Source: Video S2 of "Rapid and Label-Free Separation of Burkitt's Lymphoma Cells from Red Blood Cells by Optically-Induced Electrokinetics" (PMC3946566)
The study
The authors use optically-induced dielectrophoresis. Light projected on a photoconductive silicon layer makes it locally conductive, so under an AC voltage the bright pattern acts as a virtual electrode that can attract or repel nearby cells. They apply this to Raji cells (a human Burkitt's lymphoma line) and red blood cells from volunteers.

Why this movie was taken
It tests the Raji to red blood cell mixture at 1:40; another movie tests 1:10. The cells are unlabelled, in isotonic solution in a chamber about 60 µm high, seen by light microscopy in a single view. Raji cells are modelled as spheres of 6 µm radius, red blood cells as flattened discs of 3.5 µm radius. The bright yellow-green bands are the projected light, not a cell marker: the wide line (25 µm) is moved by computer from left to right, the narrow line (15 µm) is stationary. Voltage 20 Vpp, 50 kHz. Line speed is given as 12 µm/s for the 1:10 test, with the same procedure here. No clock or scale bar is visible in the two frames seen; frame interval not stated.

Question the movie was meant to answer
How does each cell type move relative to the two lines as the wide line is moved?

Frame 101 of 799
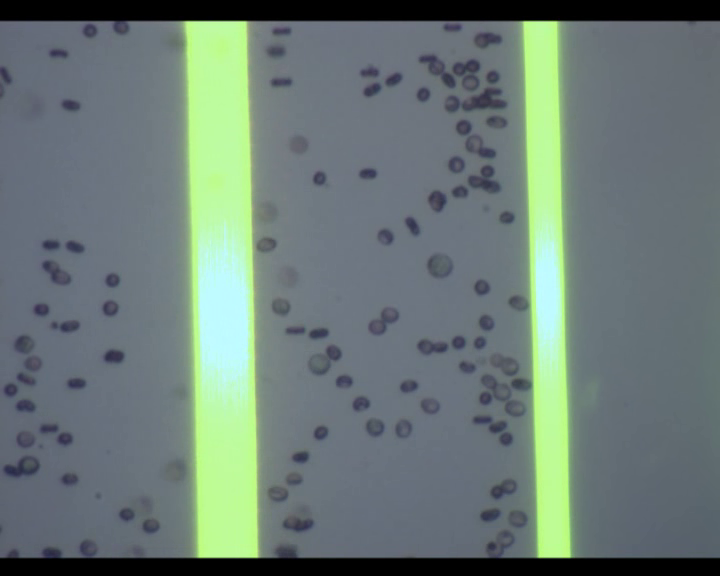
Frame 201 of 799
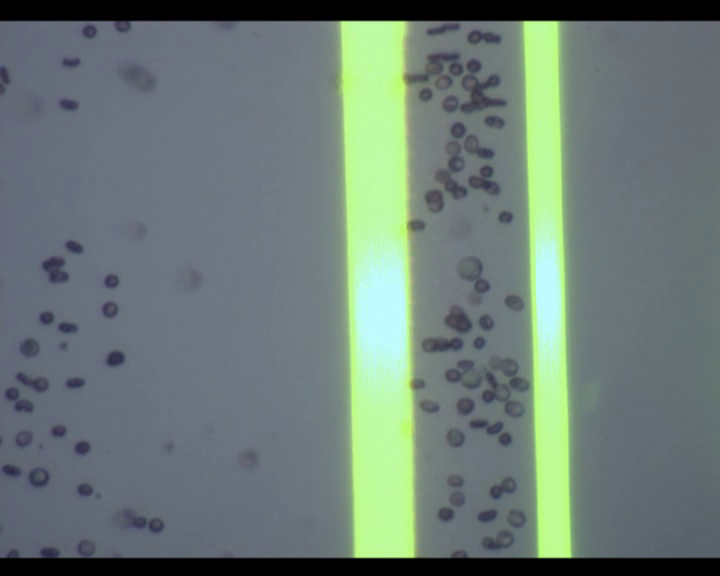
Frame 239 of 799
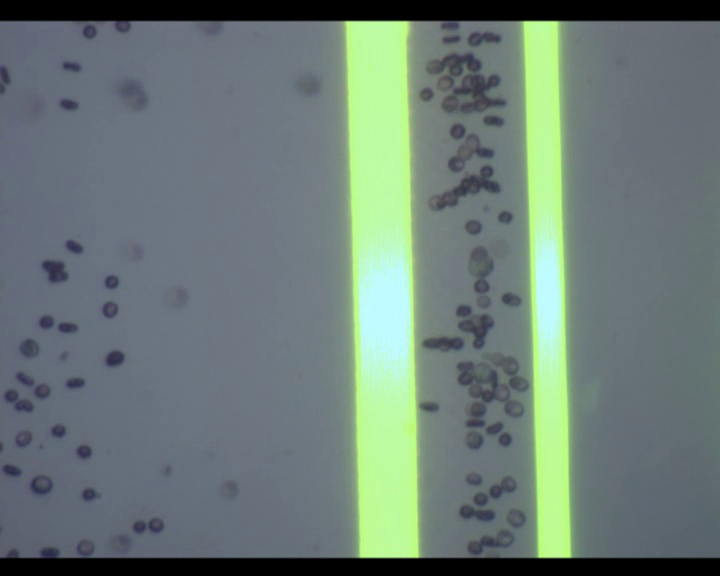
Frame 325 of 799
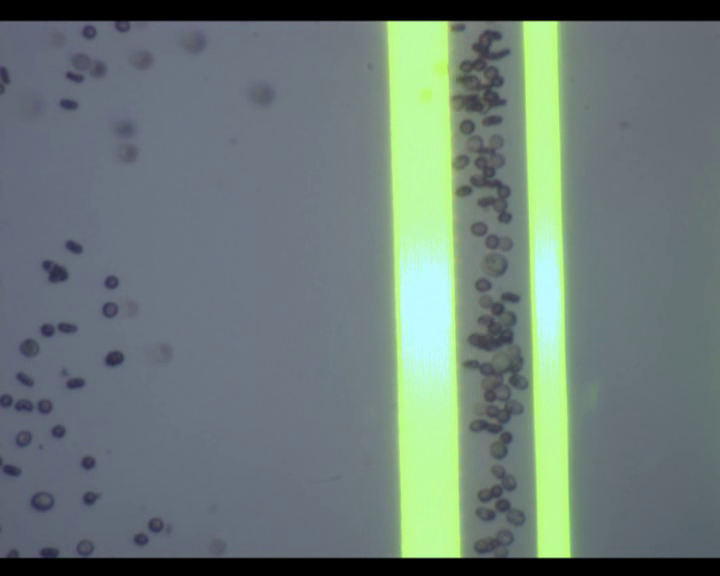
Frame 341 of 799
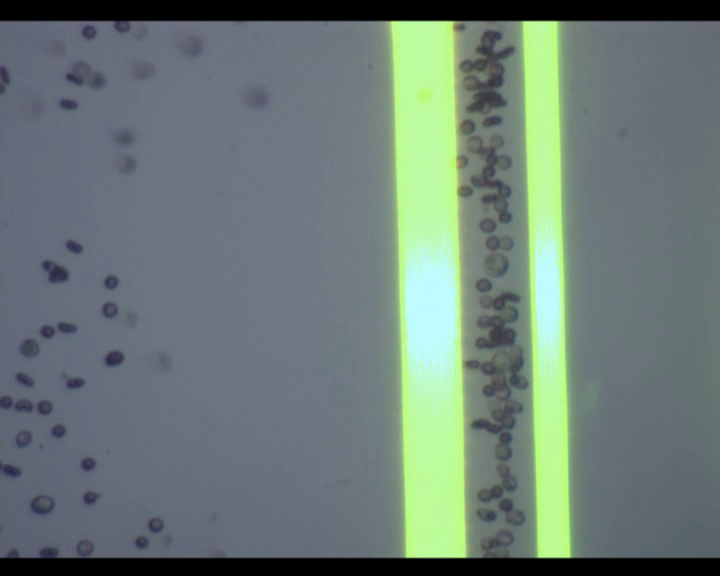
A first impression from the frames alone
Red cells do not return to the edge-on state when the gap reopens: orientation memory or a change of shape. Seen: early in the sweep (about 46-137) many red cells in the open gap are short dark rods. After compression, when the gap is wide again (753-799), nearly all cells there look round, with thick dark rims and small pale centres, while many red cells behind the wide line are still rods at 776. In the close-ups the late cells look slightly smaller than the broad pale discs of frame 1. Gap width alone therefore does not set orientation. Inference: the field near the narrow line may now be weaker, floor contact may hold discs flat, or squeezing, heating or field exposure may have rounded some cells toward spherocyte- or stomatocyte-like shapes, which would show less electro-orientation. The notes record individual turns but not this before/after asymmetry.

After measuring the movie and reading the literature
Red cells stay round after the light sweep
After a moving bar of light under AC voltage has swept red blood cells together and pulled back, nearly all of them stay round instead of standing on edge, and they look smaller than the flat discs at the start, so a change of shape is more likely than a memory of tilt, though it is not proved.

A flat red cell in this AC field turns until its disc contains the field direction and looks like a short rod; the source paper says so. The first reader noticed that after the wide line squeezed the cells and jumped back, the gap cells did not stand up again.

By eye this holds. At 753-787 the gap is about 247 px, between its widths at frames 91 and 137, yet among about 61 fitted objects there are only one clear rod, one tilted oval and an elongated shape or two in clusters. The automated rod count is spoiled by touching cells and does not confirm it. The voltage was on: rods left of the line stay edge-on until about 787, then fill out.

Is it tilt or shape? Frames 1 and 799 both lack voltage and can be compared. Fits of at least 17 px fall from 41 of 71 to 4 of 46. A tilted disc keeps its longest axis, yet seven isolated late cells measure 16.8-18.7 px against 19.0-22.6 for eleven hand-picked starting discs. In Video S1 three rods were followed. One meets the wide line and becomes a 13-16 px ring, from a 20-21 px disc; one ends at 13.6 px from 19 px, with sparser tracking; the third could not be measured.

Several results go the other way. At least two S1 rods beside the line stayed rods until it left, so contact is not enough. Left of the line, four isolated rods keep 20.4-22.1 px, but all seven round uncrossed cells measured are small too, already at frame 207, so the crossed/uncrossed comparison is mixed. Settled crossed cells reach 17.7-19.0 px in longest axis, touching the disc range. Small cells, like the late ones, were 30 of 71 fits at the start, so selection contributes to an unknown extent.

I hold shape change in some to many cells at about 55%, ahead of orientation memory (17%) and selection (12%). The cause is untested: edge-field stress, heat, light and crowding cannot be separated here. AC fields are known to turn red cells from discs to echinocytes and to lyse them (PMC5909407), so this would be a new setting for known damage. The paper's two figures of the experiment neither plot nor mention it, and Figure 9 stops before the gap reopens. Cutting and reapplying the voltage after the sweep, with phase imaging of tracked cells, would decide.

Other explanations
1. Orientation memory, free angle about the field, or floor contact (about 17%). For: S1 rods visibly change view near the line. Against: flat discs should fit at 17-20 px; only 4/46 do at 799 with voltage off.
2. Selection: small dark cells kept, discs lost (about 12%). For: 30/71 fits at frame 1 are already small; many cells were lost from the gap. Against: small fits number 42 at 799, and 2 followed S1 cells shrank.
3. Medium or field exposure alone, without line contact (about 8%). For: 7/7 round uncrossed residents are small. Against: they do not shrink further between 207 and 777, and 4 isolated left-hand rods keep disc length.
4. Focus, height or overlap bias (about 6%). For: late cells are lifted and stacked. Against: settled sharp cells also fit small.
5. Voltage reduced before 753 (about 2%). Against: left-hand rods stay up to about 787.

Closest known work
PMC5909407 (opened in passages): AC dielectrophoretic stress on human red cells causes disc-to-echinocyte change, stiffening and lysis. Same: AC field at electrode edges alters red cell shape. Differs: metal electrodes, 1.58 MHz, stretching by positive DEP. Left as new, if real: apparent rounding during a light-line sweep at 50 kHz, with loss of electro-orientation.
PMC3946566 (source, opened): orientation at switch-on and self-rotation only.
Listings only, not opened: PMC6001685 (electro-orientation theory), PMC3988152 (self-rotation), PMC6523307 (AC lysis of blood at 20 Vpp, 1 MHz).

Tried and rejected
Automated rod fraction: crowding leaves 0-4 isolated objects at 207-743 in the stricter pass except 17-20 before that, and late rods are merged pairs, so it neither shows nor refutes the loss of rods. Size against time: edge-on discs fit as small circles (17/70 >=17 px already at frame 91), so when cells rounded in the main movie is not claimed. Crossed versus uncrossed cells as a control: given up as decisive, because round uncrossed cells are small too. S1 for return to edge-on: field ends too soon. Fits in the closed S1 gap are unreliable beside the saturated lines. Searches found no direct match for light-induced DEP rounding red cells.

